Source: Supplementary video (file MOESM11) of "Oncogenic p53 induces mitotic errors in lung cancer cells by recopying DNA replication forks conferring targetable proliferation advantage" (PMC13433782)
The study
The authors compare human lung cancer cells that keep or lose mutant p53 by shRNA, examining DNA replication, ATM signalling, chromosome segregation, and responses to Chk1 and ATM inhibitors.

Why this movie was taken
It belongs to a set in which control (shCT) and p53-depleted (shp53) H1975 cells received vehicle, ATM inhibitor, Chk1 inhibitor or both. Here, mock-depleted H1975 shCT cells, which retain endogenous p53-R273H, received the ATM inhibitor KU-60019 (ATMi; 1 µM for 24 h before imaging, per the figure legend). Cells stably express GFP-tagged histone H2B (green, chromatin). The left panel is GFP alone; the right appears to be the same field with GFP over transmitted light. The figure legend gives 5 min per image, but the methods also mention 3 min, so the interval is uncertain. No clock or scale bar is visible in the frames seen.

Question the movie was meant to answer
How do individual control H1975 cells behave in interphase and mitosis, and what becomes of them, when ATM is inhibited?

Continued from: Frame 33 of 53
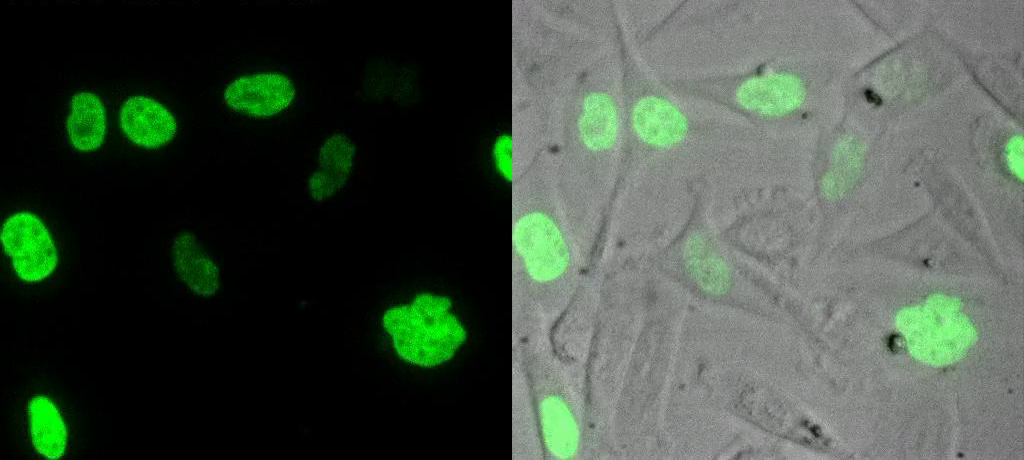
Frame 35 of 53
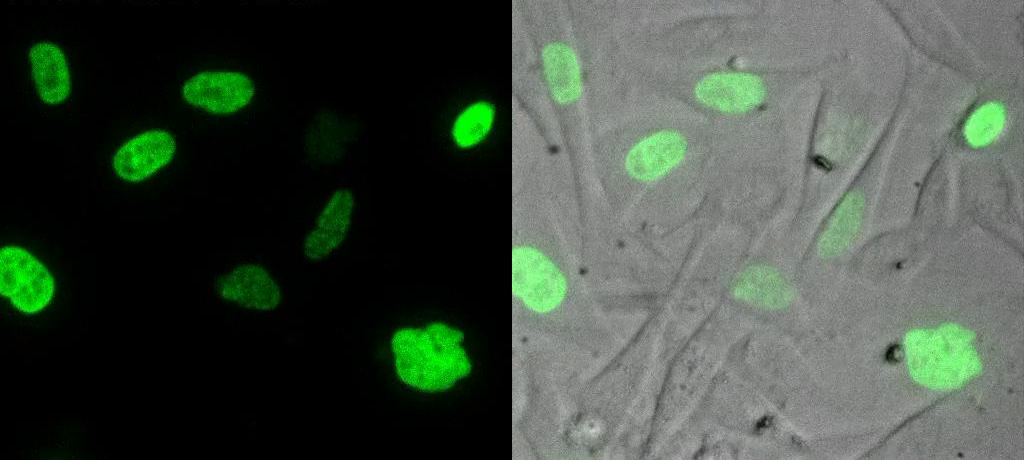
The two newest daughters remain in early interphase, and their nuclei behave as soft bodies being reshaped during migration. The waisted nucleus straightens into a slim, smooth oval within one interval, and its terminal lobe merges into the outline, favouring reversible squeezing over the micronucleus I left open. Its sister does the reverse: the smooth oval bends and pushes out a narrow tip, then shortens into a rounded wedge with that tip mostly drawn back. Actomyosin and crowding probably drive both changes, perhaps helped by a lamina still maturing after mitosis. Neither nucleus sheds a visible H2B-positive fragment.

The other labelled cells also stay in interphase despite ATM inhibition. The two neighbours near the upper edge migrate apart with smooth outlines and visible nucleoli, and the lobed nucleus shifts its bulges without condensing. The scalloped unlabelled cell loses its distinct edge, consistent with further flattening. A small, granular, refractile body at the lower edge could be a rounded cell or a dying remnant.

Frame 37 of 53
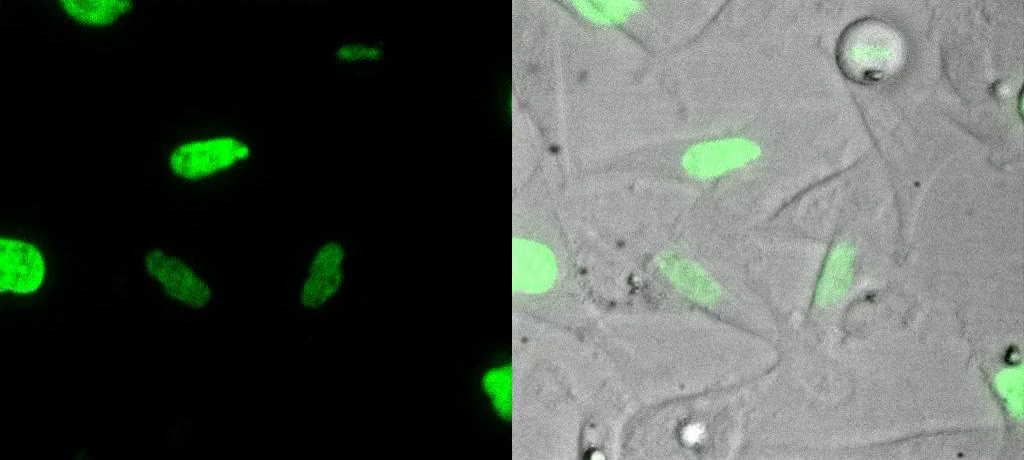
A third labelled cell enters mitosis and lines up its chromosomes despite ATM inhibition. Its barely labelled nucleus is multilobed, with diffuse chromatin, and sits in a flat cell; the body then begins to round while the chromatin is still faint, and now the cell is a refractile sphere with a narrow H2B-positive bar, a metaphase plate edge-on. The dark particle it has carried since early in the movie supports its identity. A misshapen nucleus has therefore not stopped this cell from reaching a bipolar metaphase. Condensation and alignment concentrate the sparse H2B-GFP enough to make it visible. No chromosome lies clearly off the plate, though weak signal could hide a small one.

The central interphase nucleus, a smooth oval one interval earlier, becomes slimmer and brighter and gains a small knob at its tip. Appearing in interphase, while the nucleus narrows, it is probably a bleb squeezed out during migration; in other cells compression, migration and actin contraction all induce such herniations [PMC11883274]. An abutting micronucleus cannot be excluded. The newest daughters remain slim, single interphase nuclei. The lobed cell is leaving the field without having divided. The small refractile body at the lower edge is now rounder and brighter, but rounding and death remain indistinguishable without H2B-GFP.

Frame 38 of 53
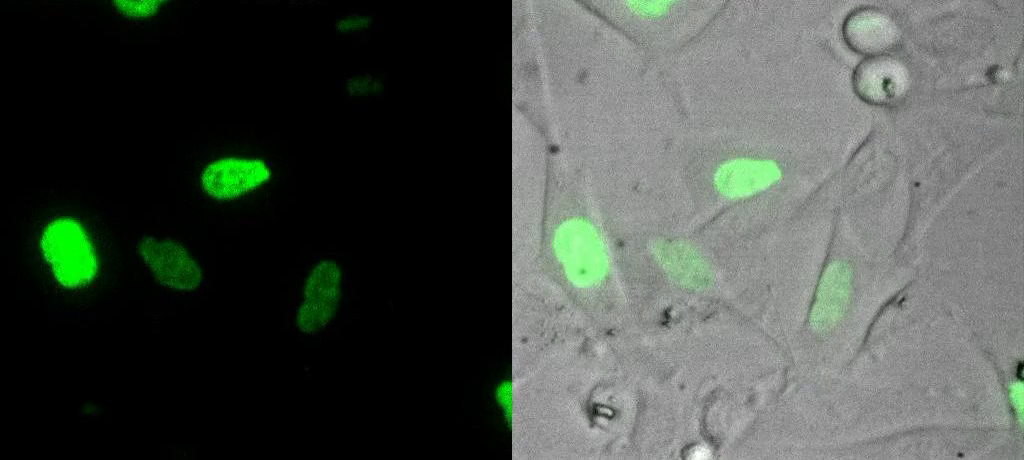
The third labelled mitotic cell separates its chromosomes and divides despite ATM inhibition. Its metaphase plate gives way to two H2B-positive bands in two touching, refractile round bodies, so anaphase and most of cleavage again fit within one interval. The dark particle goes with the lower daughter. No bridge or lagging chromosome spans the gap, but this sparse H2B-GFP could easily miss one. The lower band looks broader and patchier, probably because it is tilted or already loosening; the two bands carry similar total signal, which gives no sign of unequal DNA inheritance.

The central nucleus keeps a blunt, tapered tip where its knob was, so the knob has been flattened against the nucleus or turned out of profile, and its fate is not yet clear. The newest daughters' nuclei again show an end lobe and a slight waist, so their shape remains changeable without shedding chromatin.

The very bright nucleus moving fully into view at the left edge is the cleft interphase nucleus followed since the start, which had been partly out of the field. Its total H2B-GFP is now well over twice its starting value, while the lobed nucleus stayed nearly constant for as long as it was fully in view, so drifting illumination is unlikely. Chromatin replication and continued H2B-GFP synthesis could both contribute. Its nucleoli are hidden by saturation, so mitotic entry is not excluded, but the cell is flat.

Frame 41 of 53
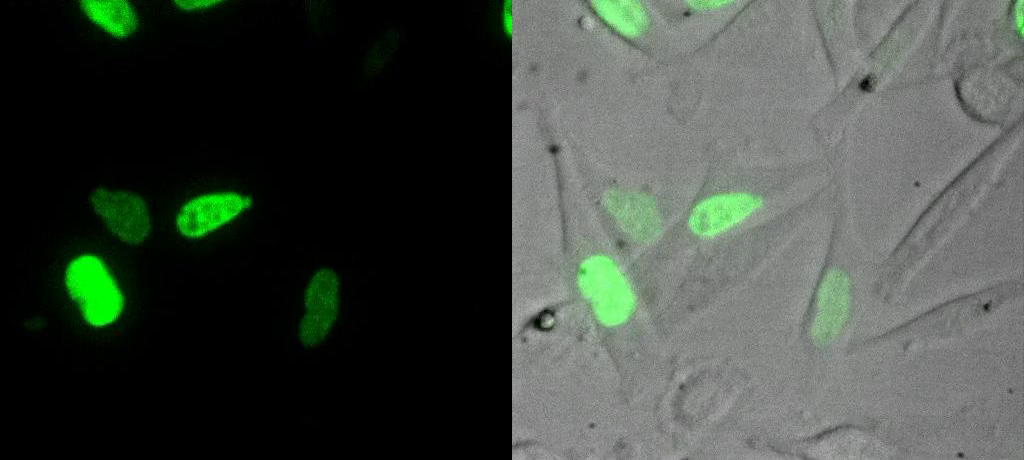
The third division ends with both daughters leaving mitosis and entering G1, again despite ATM inhibition. While their bodies are still round, their condensed bands loosen into faint, broader nuclei; the cells then flatten, the dark particle still marking one of them. That daughter, the one best in view, ends with a single elongated nucleus without its parent's multiple lobes, so passage through mitosis has rebuilt a simpler nuclear shape. Decondensation spreads the sparse H2B-GFP until it nearly vanishes, so the fading reflects chromatin reopening rather than DNA loss, and small segregation errors would be invisible.

The central nucleus again shows a tiny knob on a narrow neck while its nucleoli become clear, confirming interphase. Its reappearance at the same tip fits a lasting bleb, perhaps at a weak spot in the lamina, or a tethered micronucleus. The nearby dim daughter of the second division also retains its end lobe.

The very bright cell's nucleus deepens its waist while the cell stays flat, arguing against mitotic entry. Beside the new daughters, an unlabelled cell becomes rounder, from retraction or possibly early mitosis.

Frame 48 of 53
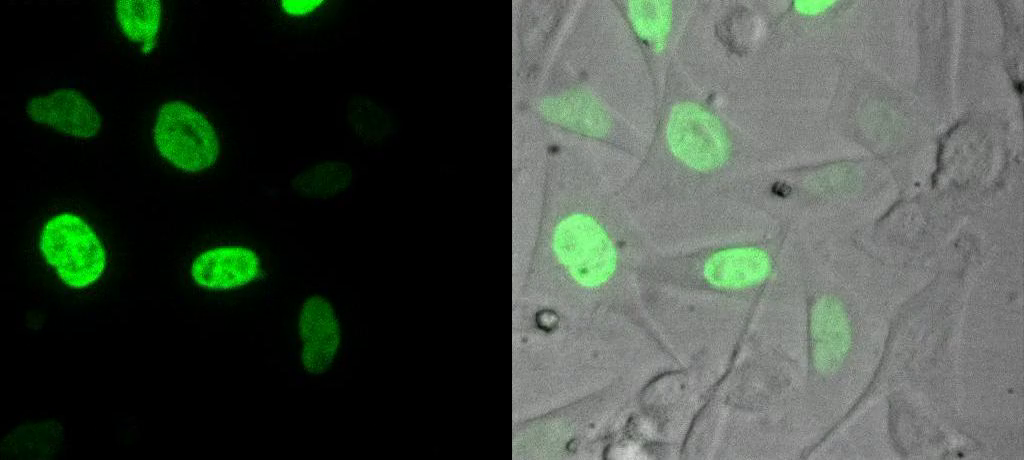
The labelled cells stay in interphase despite ATM inhibition, with no new mitosis or death among them. The very bright cell's nucleus broadens and dims enough to show several nucleoli, which confirms interphase; a notch remains from its waist. It now holds roughly three times the H2B-GFP and about two and a half times the nuclear area it had at the start, so this cell has grown throughout the movie without dividing. It is perhaps nearing G2, but continued H2B-GFP synthesis and flattening also contribute, so signal alone does not give its DNA content.

The central nucleus keeps its knob as it turns and changes outline. Such persistence, after the knob arose on a smooth interphase nucleus, favours a stable lamina-poor bleb over a micronucleus from faulty mitosis. Another nucleus at the upper edge carries a similar knob whose origin I did not see. Neither can be attributed to ATM inhibition.

One upper cell retracts around a compact, bright nucleus, then respreads as that nucleus opens into a larger, dimmer oval, again without chromosome condensation. The third division's probable daughters lie close, then separate as spread G1 cells.

Along the lower edge, an unlabelled round cell gives way to two touching spheres, perhaps a division. Elsewhere on that edge a separate cluster of refractile spheres becomes irregular, so death remains possible there.

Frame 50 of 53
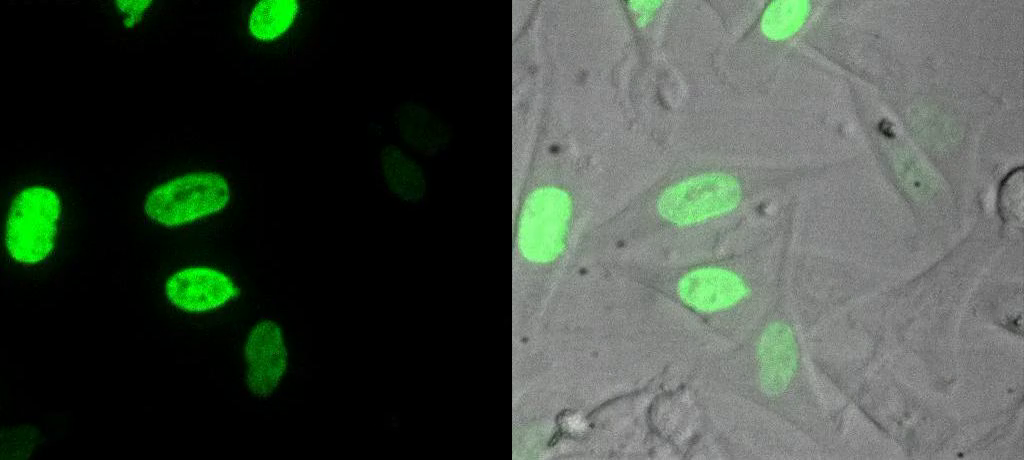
The labelled cells remain in interphase despite ATM inhibition, and their nuclei keep changing shape as they migrate. The very bright cell's nucleus turns with its notch intact, then narrows and brightens until most nucleoli are hidden. Its body stays flat and elongated, so the nucleus has probably thickened under lateral squeezing rather than begun mitotic condensation. The nucleus above the central one stretches into a long oval with clear nucleoli.

The central nucleus still carries its knob at a tapered tip, which favours a stable bleb, though a tethered micronucleus is not excluded. The knobbed nucleus at the upper edge now looks ragged where it remains in view; herniation, folding or fragmentation could explain that, but most of it is outside the field. The third division's probable daughters come together again as spread cells, so separation was not lasting.

Along the lower edge, one unlabelled cell spreads while its refractile neighbour dwindles to a small, tailed body, which strengthens the case for a dying remnant without proving it.

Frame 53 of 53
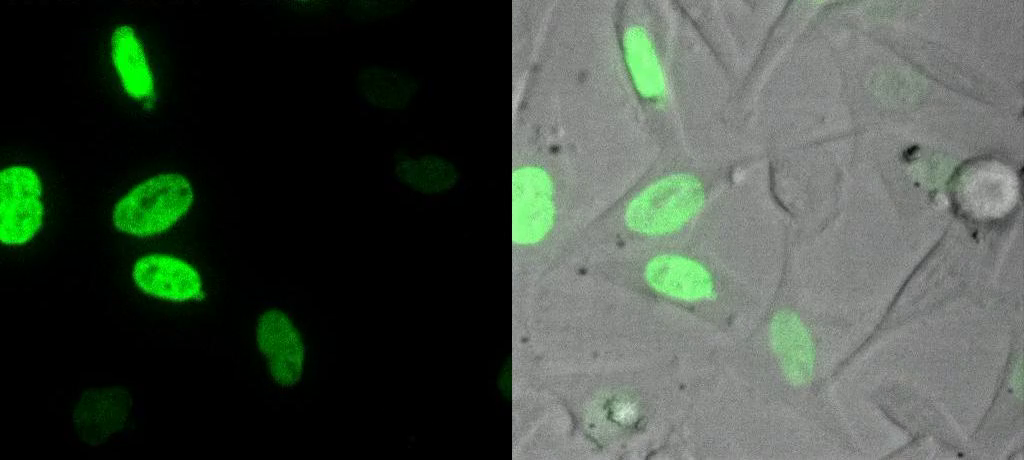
The movie ends with the labelled cells in interphase: ATM inhibition has not prevented three labelled cells from completing bipolar divisions, and no labelled cell in view has clearly died. The very bright nucleus again reveals nucleoli while keeping its notch, supporting reversible squeezing over mitotic condensation. The knobbed nucleus at the upper edge probably migrates into view as a smooth, slim nucleus with a small, dim, ragged tip; if it is the same cell, my fragmentation concern is much weaker, leaving a bleb or micronucleus. The central nucleus keeps its own knob.

The third division's probable daughters separate again. Beside one, an unlabelled cell stays spherical and ends more refractile, so mitosis, detachment or death remain possible. The small refractile remnant now overlaps a faint, irregular interphase nucleus, perhaps adhering to or engulfed by that cell.

These divisions suggest ATM activity is dispensable for gross segregation here, but subtle damage, later fate and inhibitor-specific effects need matched vehicle cells and longer tracking.

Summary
H2B-GFP shows chromosomes condensing, aligning, separating and decondensing as Cdk1 activity rises and falls. Times are nominal at 5 min per frame (frame 53 = 260 min); the speed of events suggests longer real intervals.

Three labelled H1975 cells complete bipolar division after about a day of ATM inhibition. The first rounds up by frame 9 (40 min) and has two chromatin masses by frame 12 (55 min). Its daughters exit mitosis out of step, the later one by frames 18–20 (85–95 min). The second forms a plate at frame 28 (135 min), has two separate chromatin bands by frame 29 (140 min) and flat, probably G1 daughters at frame 31 (150 min). The third, whose nucleus was multilobed beforehand, is in metaphase at frame 37 (180 min), dividing at frame 38 (185 min) and spread by frame 41 (200 min).

The other labelled cells migrate in interphase, their nuclei bending, contracting and reopening. One notched nucleus stays in interphase for all 53 frames while its total H2B-GFP rises about threefold. The large lobed nucleus never divides before it leaves, around frame 38. No labelled cell clearly dies.

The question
The movie answers partly. ATM-inhibited control cells enter mitosis, align chromosomes, divide and respread: frames 9–20, 28–31 and 37–41 show this. No labelled cell arrests in mitosis, and no bridge or lagging chromosome appears. In the first two divisions, total H2B-GFP in the sister nuclei agrees within about 4% (frame 19) and 10% (frames 31–32), so segregation is balanced to that accuracy; losing one small chromosome would not show. Anaphase falls between frames, and the first division's late daughter had transient side lobes at frame 18.

The matched vehicle movie shows that these cells can missegregate without the inhibitor: one division leaves a separate chromatin body, another has bridges, and a third has a fine thread between sisters. The three divisions here look cleaner, but that is too few to claim an effect. In the movie of p53-depleted cells given the same inhibitor, one cell keeps condensed chromosomes without dividing for more than 20 frames. The contrast fits a greater need for ATM when mutant p53 is lost, but single fields cannot give rates.

Interphase cells stay motile, but many leave the field, so their fate is unknown. Some unlabelled cells may die along the lower edge (frames 48–53).

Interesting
Some interphase nuclei carry a lasting knob. The central nucleus, possibly the first division's other daughter, is a smooth oval at frames 35–36, gains a knob as it narrows at frame 37 and still has one at frame 53. I am confident that it arose in interphase, which favours a bleb over a missegregated chromosome. Nuclear knobs also occur in the vehicle movie, where some follow mitosis, so the inhibitor is not required. Lamin B1, cGAS and centromere staining would help identify them.

The lobed nucleus (frames 1–38) is large and keeps visible nucleoli. Its total H2B-GFP stays within roughly 15% of its mean while fully in view, whereas the notched nucleus and the second division's daughters gain signal. It may be polyploid and not cycling, but this is a guess. Lobing alone does not explain it: the third dividing cell also had a multilobed nucleus, and its best-followed daughter emerged with a simple one. DNA content, EdU and p16 or β-galactosidase staining, plus longer tracking, would test it.

Several nuclei contract, brighten and reopen without dividing or dying, including the first division's probable late daughter (frames 20–31, identity uncertain), whose total H2B-GFP does not fall. Actomyosin squeezing of soft nuclei is my guess; in other cancer lines ATM inhibition lowers lamin A and makes nuclei more deformable [PMC9198445]. I am fairly sure of reversibility, not of any ATM link. Blebbistatin, lamin A measurement and inhibitor washout could test this.

